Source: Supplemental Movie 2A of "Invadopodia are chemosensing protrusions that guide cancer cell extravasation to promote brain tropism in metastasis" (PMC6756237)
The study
The authors inject human cancer cells into a vein of the chorioallantoic membrane (CAM) of living chick embryos and film them by confocal microscopy in the capillaries. They compare control cells with PAK1-knockdown cells, studying invadopodia, actin-rich protrusions that can degrade matrix.

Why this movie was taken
It belongs to the basic description of tumour cells in CAM vessels. It most likely shows an MDA-MB-231 breast cancer cell without PAK1 knockdown. Green is zsGreen, either alone or fused to the invadopodia protein TKS5; the caption does not say which. Red is injected fluorescent lectin, which labels the luminal surface of endothelial cells and their junctions. In a related figure, the black space beyond the red layer is described as stroma. Single view, 161 frames; no clock or scale bar is visible in the frames seen, and the frame interval is not stated. How 2A differs from 2B is not stated.

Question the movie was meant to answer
How do the cell's shape, protrusions and position relative to the vessel wall change over time?

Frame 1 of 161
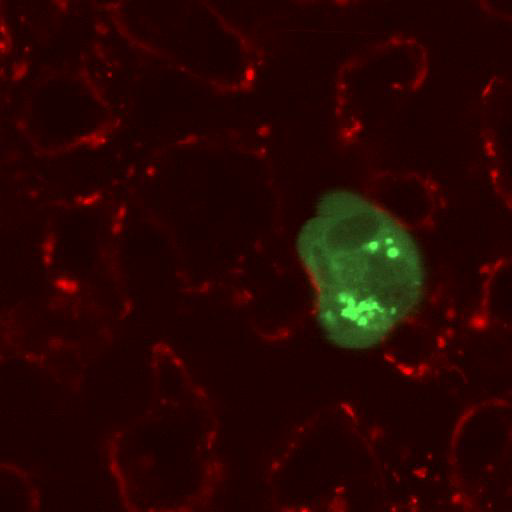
A human tumour cell, probably MDA-MB-231, has lodged in the capillary bed of a living chick CAM. This bed is a thin, sheet-like network in which blood flows around pillars of stroma. Lectin marks the luminal face of the endothelium, so many of the rings and arcs here are probably pillar walls, with stroma inside and lumen between them, although both spaces look dark. Circulating tumour cells often stop where a capillary is narrower than they are. To leave, a cell must open a path through endothelial junctions and basement membrane, and invadopodia, built from actin and TKS5 and delivering proteases, are thought to help. The movie follows whether this cell makes such protrusions and crosses the wall.

At present the cell appears to be intravascular and wedged in place. Lectin-labelled wall lies along its indented flank and against its opposite side, while rounded lobes bulge into the gaps between, as expected of a soft cell moulded by its surroundings. Its outline is smooth, with no slender protrusion across the endothelium. The dim oval areas exclude zsGreen and could be nucleus or vacuoles. The bright clusters lie well inside the cell, so they are more likely vesicles or aggregated reporter than invadopodia, though one optical plane cannot settle this.

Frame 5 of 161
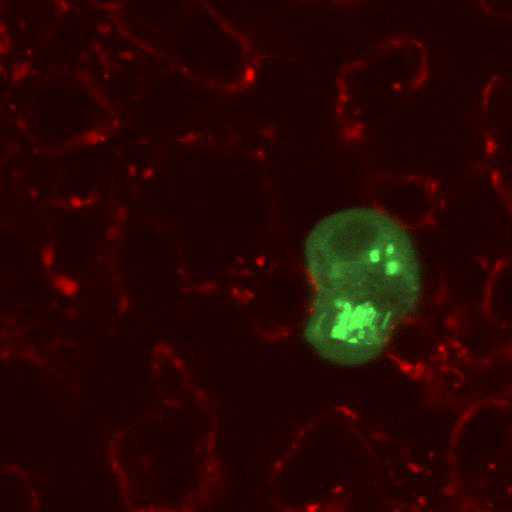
The tumour cell is slipping lengthwise through the gap between the capillary walls, probably because blood pressure is pushing it. Both ends advance the same way, slowly at first and most clearly in the last step, while the lectin-labelled wall along its indented flank stays almost in place. The dim oval and bright clusters travel with the cell. Its leading end bulges beyond the waist and its length hardly changes, so this looks like a soft body sliding and deforming at a constriction. Active crawling cannot be ruled out, but no leading protrusion is visible.

The parallel streaks in the clusters are best read as the cell jolting during the scan, not as actin bundles or growing invadopodia. The notched upper lobe in the first frame was probably partly the same effect, so it is weaker evidence of moulding than I suggested. The endothelium still borders the cell on both sides, with no sign of crossing.

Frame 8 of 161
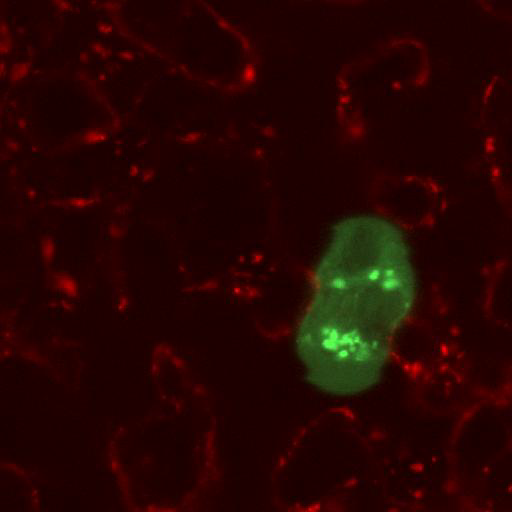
The tumour cell is now being drawn out as it flows through the gap, passing its contents from the trailing lobe into the leading one. The front advances most, the bright clusters less and the rear least, so the cell lengthens, the trailing lobe narrows and the leading lobe widens. The lectin-labelled walls stay put while the cell moves past them, which fits a pressure-driven cell whose rear is held back by friction or by stiffer contents. The dim oval lags and becomes narrower and fainter, perhaps because it is being squeezed, though it may be leaving the focal plane.

The leading cap is broad, smooth and free of clusters, and it is enlarging. It could be cytosol pushed ahead of the vesicles or a bleb-like bulge; its side notches are motion during the scan. The front has nearly reached the lectin-lined pillar ahead but stays in the dark space before it. With no slender protrusion or breach visible, this still looks like movement along the lumen rather than extravasation.

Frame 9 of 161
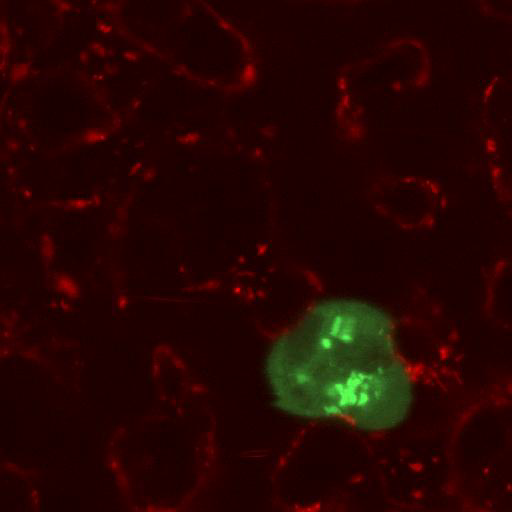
The tumour cell rolls as it comes out of the gap and runs into the pillar ahead, ending pinned at a branch point between three pillars. Within one frame its contents turn together by about 40 to 55 degrees: the dim oval that trailed in the gap swings into the lobe away from the lectin-bright wall, while the bright clusters that led turn toward that wall. The cell shortens by about a fifth, widens and becomes three-lobed. So its rear has not simply caught up; the body has tumbled, probably because blood pressure kept pushing while contact with the walls held one side back. Cortical recoil of the stretched cell could help it shorten. One lobe remains in the gap it came through, and two bulge into the channels on either side of the lectin-lined pillar cap, which dents the leading edge. The trailing clusters are smeared, so the cell was still moving during the scan.

The walls left behind look continuous, with the small pillar's lining now visible all round, which argues against a breach there. The lobes are broad and follow the lumen, more like passive moulding than invadopodia. Rolling past the endothelium also suggests that contact with the gap walls was not firmly adhesive. Which branch the cell will take is not yet clear.

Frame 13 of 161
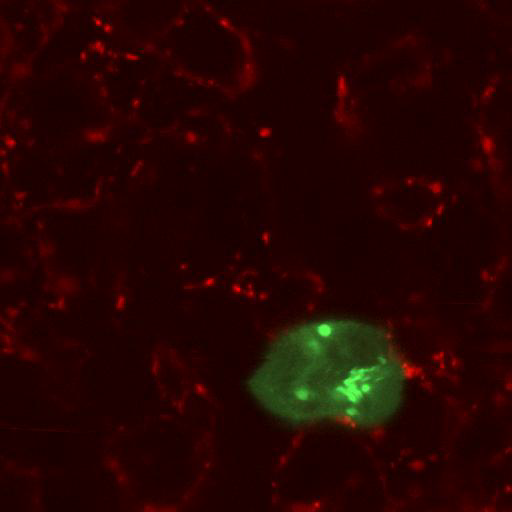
The tumour cell is still caught at the branch point, its mass shifting between the two channels on either side of the pillar ahead. At first its rear settles further out of the gap while the leading lobe on the lectin-bright side creeps down its channel, carrying the bright clusters slightly with it. In the last step this reverses: that lobe draws back, the clusters return, and the opposite lobe extends to a blunt, tapered tip in the other channel. Because the pillar walls hardly move, this is a shift of the cell itself, probably a soft body straddling a fork and responding to fluctuating pressure. Cortical contraction or an active protrusion could contribute.

The tip is broad-based and points along the dark space that I read as lumen, not across the lectin layer, so it does not look like an invadopodium. Fading of some pillar linings suggests a slight focus shift, which may exaggerate the shape change. There is still no sign of crossing.

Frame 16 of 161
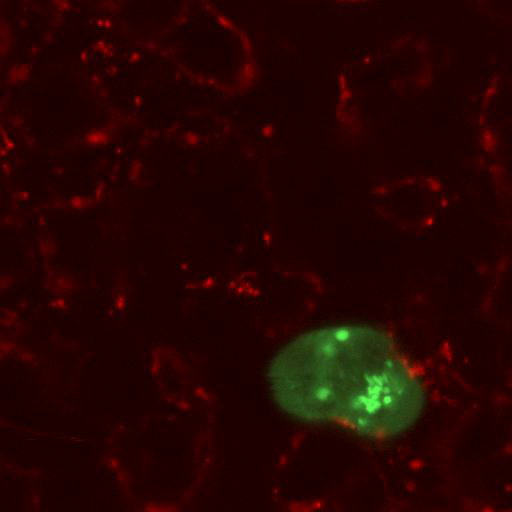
The tumour cell swings back toward the lectin-bright side of the fork and begins to settle into that channel. Most of the shift comes in the first step: the tapered tip in the opposite channel disappears and the cell body and bright clusters move together. After that, the leading lobe only creeps forward while the rear almost stops. The clusters keep their arrangement, so the cell is moving as a unit, more like a body pushed by fluctuating blood pressure than one crawling behind a protrusion.

The tip's rapid loss, and the less streaked clusters afterwards, suggest that motion during the scan sharpened it, so it is weaker evidence of an extension than I implied.

The cell now bends around the lectin-lined pillar cap, with a waist between it and the opposite wall. Lectin on that wall shifts slightly outward and lies along the cell, while more distant walls hardly move, so the cell may be pressing the endothelium aside. I see no process crossing either wall; contact has grown closer, but crossing has not begun.

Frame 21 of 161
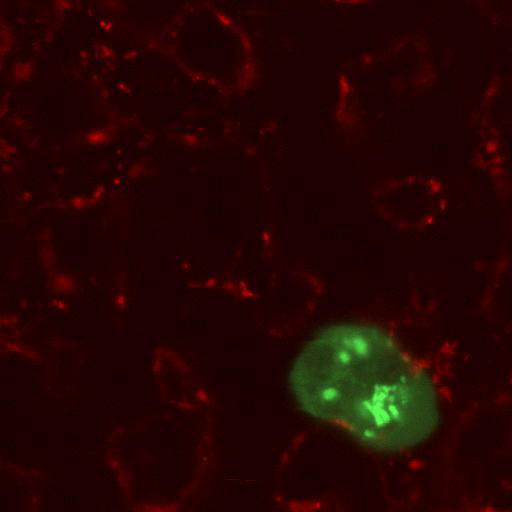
The tumour cell works its way into the channel on the lectin-bright side, moving almost as one body. Its front and rear both advance by about a tenth of a cell length, more than half of that in the first step, and its length hardly changes. The bright clusters go with them and turn back by roughly ten degrees as the cell pivots around the pillar cap. This fits a soft body pressed into a channel and aligning with it, probably by blood pressure, better than fluid cytoplasm streaming past bulkier contents that are held back. The dim oval, now faint, lies in the lobe away from the lectin-bright wall, behind the waist. A second, less distinct dim area borders that wall at the waist; either could be nucleus or vacuole, so what limits passage cannot be read from them.

Lectin on the pillar cap stays fixed as the cell slides round it, whereas patches beside the leading lobe move slightly outward. This supports the idea that the lobe is pushing that endothelium aside.

The leading lobe also overlaps faint lectin along the pillar's shoulder. It may be lying above or below a sloping wall, so overlap in one optical plane is not evidence of a breach. Its front remains broad and smooth, without a slender protrusion, and still looks intravascular.

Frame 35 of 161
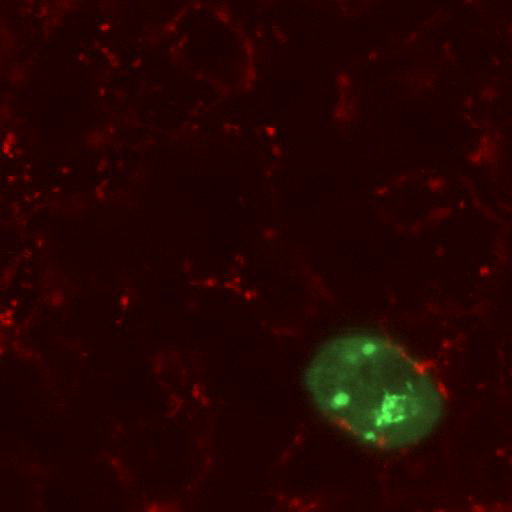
The tumour cell's advance has nearly stalled: its front hardly moves while its rear creeps forward in two small steps, early and late, so the cell shortens into a compact oval. Its waist becomes shallower against both walls, and the bright clusters drift forward with the rear. This fits a soft cell packed against resistance ahead, with its cortex perhaps rounding it up. A slight focus shift, suggested by fading and reshaped pillar linings elsewhere, could also make it look smaller.

Contact with endothelium is now more extensive. Lectin runs almost directly along the leading flank, and more appears along the pillar side. These patches keep nearly the same positions, so the cell is settling against the wall, with little sign that it is still pushing it outward as I suggested earlier.

Several cluster bars now resolve into a tangled mesh, supporting vesicles or aggregated reporter blurred by jolting. No slender protrusion or crossing is visible; the cell appears arrested within the lumen.

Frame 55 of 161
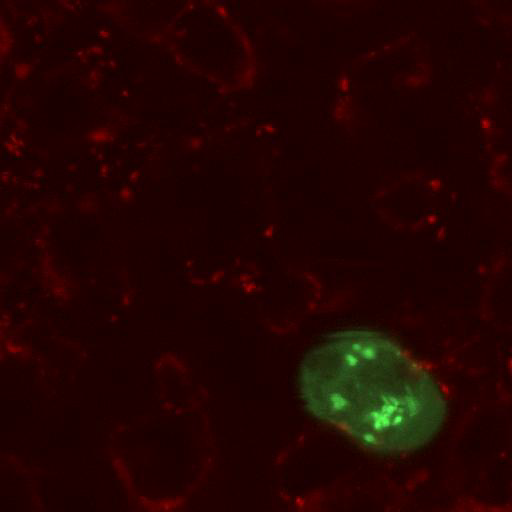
The tumour cell stays arrested in the channel, held between the lectin-lined pillar and the opposite wall without net advance. For most of the interval its ends, clusters and flanking lectin keep their places, so it has reached a balance between the pressure pushing it and the resistance of the walls. Brief smearing of its rear edge and clusters suggests it still jolts in place, probably with blood pulsation.

Late on, the cell looks slightly longer and its waist deeper, while extra clusters appear in the rear. Pillar linings elsewhere sharpen at the same time, so a focus shift probably explains much of this, rather than spreading or new vesicles. By the same logic, the rounding and shortening I described earlier was probably partly optical.

The same shift brings the dim oval back into view in the rear lobe, so it still lies behind the waist. The second dim area remains against the lectin-bright wall, and neither can be named as the nucleus. Neither flank bears a process crossing the endothelium. Close contact has lasted without visible invadopodia, although thin ones outside this plane would be missed.

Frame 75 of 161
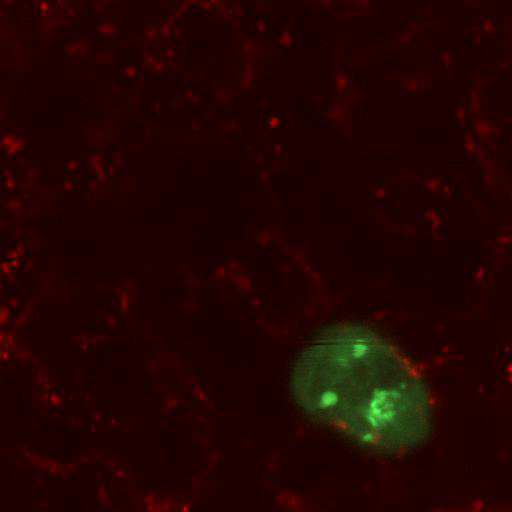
The tumour cell stays in the channel between the pillar cap and the opposite wall, but late in the interval it slips back slightly. Around frame 70 its rear, front and clusters all shift backward together, by about 4% of its length, while the pillar walls move much less. Because the whole arrangement moves as one, this is more likely a small real retreat than an effect of focus, and probably reflects a change in the pressure balance across the cell. Pillar linings far from the cell do fade over the same period, so drift of the plane through a rounded cell may account for its smaller leading lobe.

The rear vesicle-like clusters support some focus drift: a group of three gradually dims to one main body, while the central mesh loses only its outer fringe. Their persistence deep inside the cell again favours vesicles or aggregated reporter over invadopodia.

Small lectin patches now overlap the leading lobe near the pillar, probably where endothelium curves above or below it. Both flanks remain smooth, so prolonged close contact still has not produced a visible crossing.

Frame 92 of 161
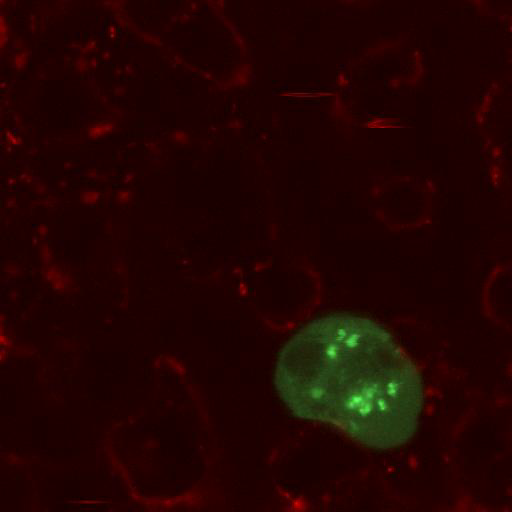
The tumour cell is now backing out of the channel. After little movement at first, its rear, front and bright clusters all retreat together, with the clearest step close to the end, so that by now it has backed up by about a tenth of its length relative to the walls. Its leading lobe withdraws and its rear approaches the small pillar, so this is a shift of the whole cell, not swelling of one end. It continues the small slip seen before, and probably reflects falling or reversing pressure across the cell, with a grip too weak to hold it; contractility could contribute.

A focus shift is superimposed on this. Early in the interval, pillar linings across the bed sharpen into rings while the cell broadens, its rear group of three clusters returns and the central mesh separates into clumps. Such coordinated changes point to a new depth, not growth or vesicle rearrangement.

At this depth the dim oval stands out clearly again in the rear lobe, and the second dim area lies beside the lectin-bright wall. Either could be nucleus or vacuole. The lectin patches over the leading lobe have faded, fitting endothelium above or below it. Both flanks still lack a process crossing the wall.

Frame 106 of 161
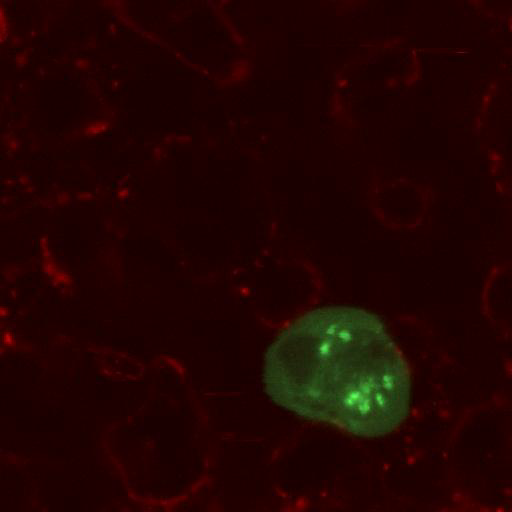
The tumour cell is rocking in its seat at the fork and ends the interval slightly backed out of the channel. It first jolts rearward, with the leading lobe withdrawing and the rear pushing out, then swings forward again before settling back for the last few frames. The clusters move less than the ends and the waist becomes shallower, while the pillar cap stays put. This fits a soft cell pushed by fluctuating blood pressure, still not anchored firmly enough to resist it, though cortical contraction could contribute. The ragged rear edge seen briefly is motion during the scan, not a set of protrusions.

Lectin-bearing bodies, one a slender oval outline, appear briefly in the dark space behind the cell. They are probably blood cells that picked up lectin, which strengthens my reading of that space as perfused lumen.

The dim rear oval moves with the cell and could still be nucleus or vacuole. Lectin still borders both flanks, with no crossing visible.

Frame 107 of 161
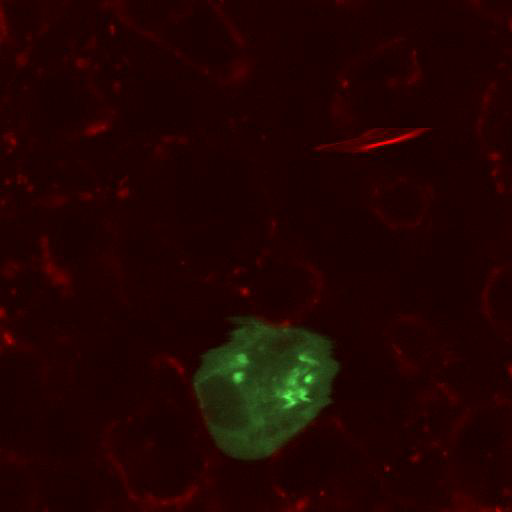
The tumour cell has come loose from its seat and swung backward across the fork, so its lobe now fills the channel on the opposite side of the pillar cap. It moves about half a cell length within one frame, while the surrounding walls hardly move. The dim oval, rear clusters and central mesh turn together by roughly 40 degrees, in the same sense as when the cell first rolled out of the gap, so it rolls as well as slides. This speed fits a surge or reversal of blood flow better than crawling, follows the gradual backing out seen before, and shows that prolonged contact had not produced lasting adhesion.

The ragged edges and zigzag clusters are motion during the scan, not protrusions. A lectin-rich body, probably a blood cell or debris, streaks through the dark space elsewhere, supporting active flow there.

The vacated wall now appears as a faint, nearly complete ring with no obvious breach in this plane. My description of the cell as arrested therefore holds only as temporary trapping, still within the lumen.

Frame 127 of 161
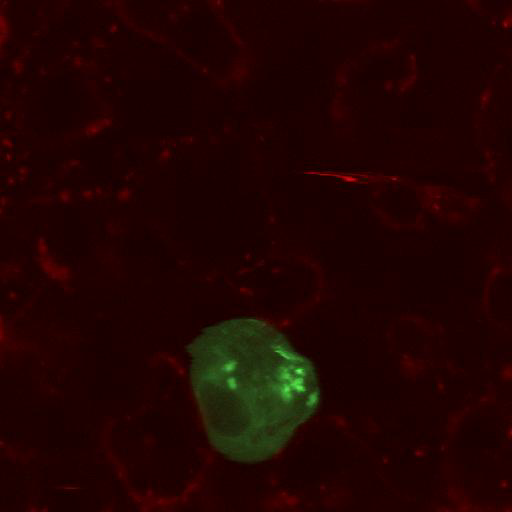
The tumour cell has found a new seat, wedged among three pillars, and makes little net advance despite continuing flow. Lectin-bearing bodies streak past in several frames, so blood still moves around it, and the pillars probably hold it mechanically. It has not stopped rolling: the dim oval stays beside one pillar wall, but about midway the oval and clusters turn together by a further 15 degrees or so, in the same sense as before, and do not turn back.

The lobe facing the open channel draws in and the cell becomes more rounded. As it makes that turn the cell briefly narrows and lengthens, pushing deeper between the two pillars that grip it, then recovers its shape, as a soft cell would under fluctuating pressure; cortical tension may help it round up. A sharp tip that appears once on the channel side and vanishes is best read as motion during the scan.

The margin retreats towards the mesh, and a separate cluster now lies almost at the edge. That edge faces the dark lumen rather than endothelium, so it is weak evidence for an invadopodium. Where the cell meets the pillars, its outline stays broad, with no visible crossing.

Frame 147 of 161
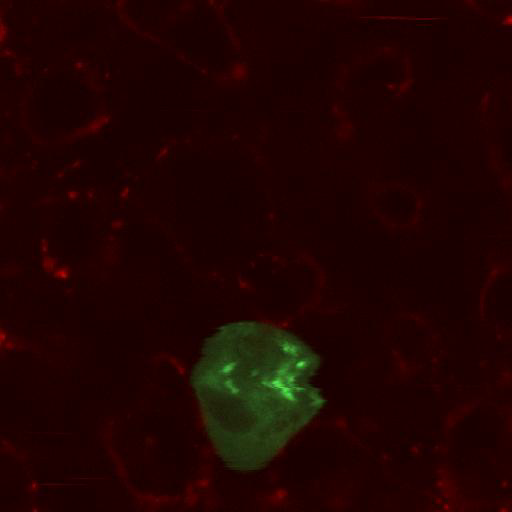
The tumour cell stays wedged among the three pillars, rocking in its seat without net advance. Lectin-bearing bodies still streak through the surrounding spaces, so flow continues, and repeated pressure pulses, perhaps with the heartbeat, probably drive the rocking. The notches come and go; in the clearest cases one flank indents while the opposite flank bulges at the same level, so they record the whole cell jerking sideways during the scan, not protrusions.

The jagged edges recur mostly in the upper half, whereas the lower lobe, between two pillar walls, usually stays smooth. The pillars therefore probably grip that lobe while the freer part swings. The lobe alternates between rounded and wedge-shaped, pressing slightly into the gap and relaxing, so the rounding I described earlier was probably part of this fluctuation rather than lasting cortical contraction.

The dim oval and clusters keep their arrangement. The cluster near the lumen-facing edge moves with the cell, further weakening an invadopodium reading, and no process visibly crosses the endothelium.

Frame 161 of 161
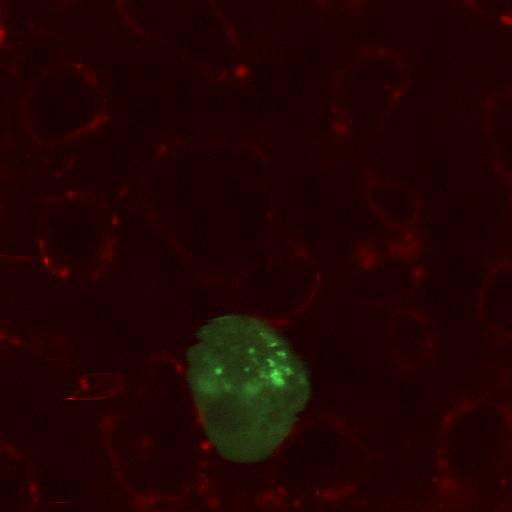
The tumour cell ends the movie still wedged among the three pillars, rocking without net advance. Its free side is repeatedly cut by notches and sharp tips that change level and vanish, while the gripped lobe alternates between wedge-shaped and rounded, consistent with pulsatile flow working on a held cell. A lectin-outlined body, probably a blood cell, lies in a neighbouring space. Lectin-rich clumps that appear late near a small pillar and rearrange there may be blood cells slowed in the bed.

In the last step the plane probably shifts: pillar linings change across the bed, the dim oval fades and the clusters resolve into separate puncta. The "mesh" I described was therefore probably puncta blurred by motion and focus, which further favours vesicles or aggregated reporter over invadopodia.

The cell has slid, deformed, lodged, broken loose and lodged again, probably driven mainly by blood flow. It never visibly crosses the endothelium, although thin protrusions outside this plane would be missed.

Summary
The CAM capillary bed is a sheet of blood flowing between endothelium-lined stromal pillars; other CAM work describes capillaries ringing non-perfused tissue islands (PMC8669669), and here passing lectin-bearing bodies cross the dark spaces outside the rings. A tumour cell too large to pass freely behaves like a soft plug, moved by flow and held by the pillars. In frames 1-8 the cell slid through a gap between lectin-lined walls and lengthened as its contents passed the waist. At frame 9 it rolled by about half a right angle, met a pillar, shortened and became three-lobed, then shifted between the two branches until about frame 16. It worked into one channel by frame 21 and was nearly still from about 35 to 69. It then backed out by small steps, by roughly a sixth of its length by frame 106. At frame 107 it broke loose, rolled about another 40 degrees in the same sense and swung across the fork. It wedged among three pillars, turned slightly further at frame 117, and rocked there until frame 161 as lectin-bearing bodies passed through neighbouring spaces. Blood pressure probably drove most of this, although neither flow nor contractility was measured. Changes in focus explain some apparent rounding and cluster changes, but not the backing out.

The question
The movie answers this partly. Shape and position are fairly clear: the cell indents and elongates (frames 1-8), rolls and becomes lobed at the fork (9-16), fills one channel (21-69), backs out (70-106), changes seat (107) and stays wedged between pillars (to 161). Lectin-lined wall borders it throughout, and it appears to remain in the lumen. Protrusions are answered less well. The lobes are broad and follow the dark channels, while brief tips and notches (13, 107-161) are mostly motion during the scan. I saw no convincing invadopodium or crossing. In companion movie 2B, a cell clearly bears ragged margins and a slender process, so comparable in-plane protrusions should have been visible here; a single shifting plane could still miss thin ones above or below. Without the frame interval, speeds and durations remain unknown.

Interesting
1. Long wall contact did not hold the cell: it rolled out of one gap (8-9), slowly backed out of a channel (70-106), then moved about half a cell length and rolled again within one frame (106-107). Trapping may be mainly mechanical, with weak or reversible adhesion. I am moderately confident. Integrin blockade or altered flow, with fast volumetric imaging, would test this.

2. Bright clusters persist inside the cell, keep much the same arrangement as it rolls, and resolve into puncta at frame 161. They could be aggregated zsGreen, lysosomes or TKS5-bearing vesicles. I am confident they are mostly internal, but unsure what they are. Comparing zsGreen alone with TKS5-zsGreen, plus endosome and lysosome dyes, would separate these.

3. A dim oval, about a third of the cell's length and up to a tenth of its area in this plane, trails in the first gap, then rolls with the cell into the lobe away from the lectin-bright wall, and later lies beside a pillar wall. That is rather small for a tumour-cell nucleus cut through its middle, so a vacuole is at least as likely, and a second dim area lies between the clusters. My confidence about its identity is low. A nuclear label would settle it; softening the nucleus by lamin A/C depletion would then test whether nuclear stiffness sets where cells lodge.

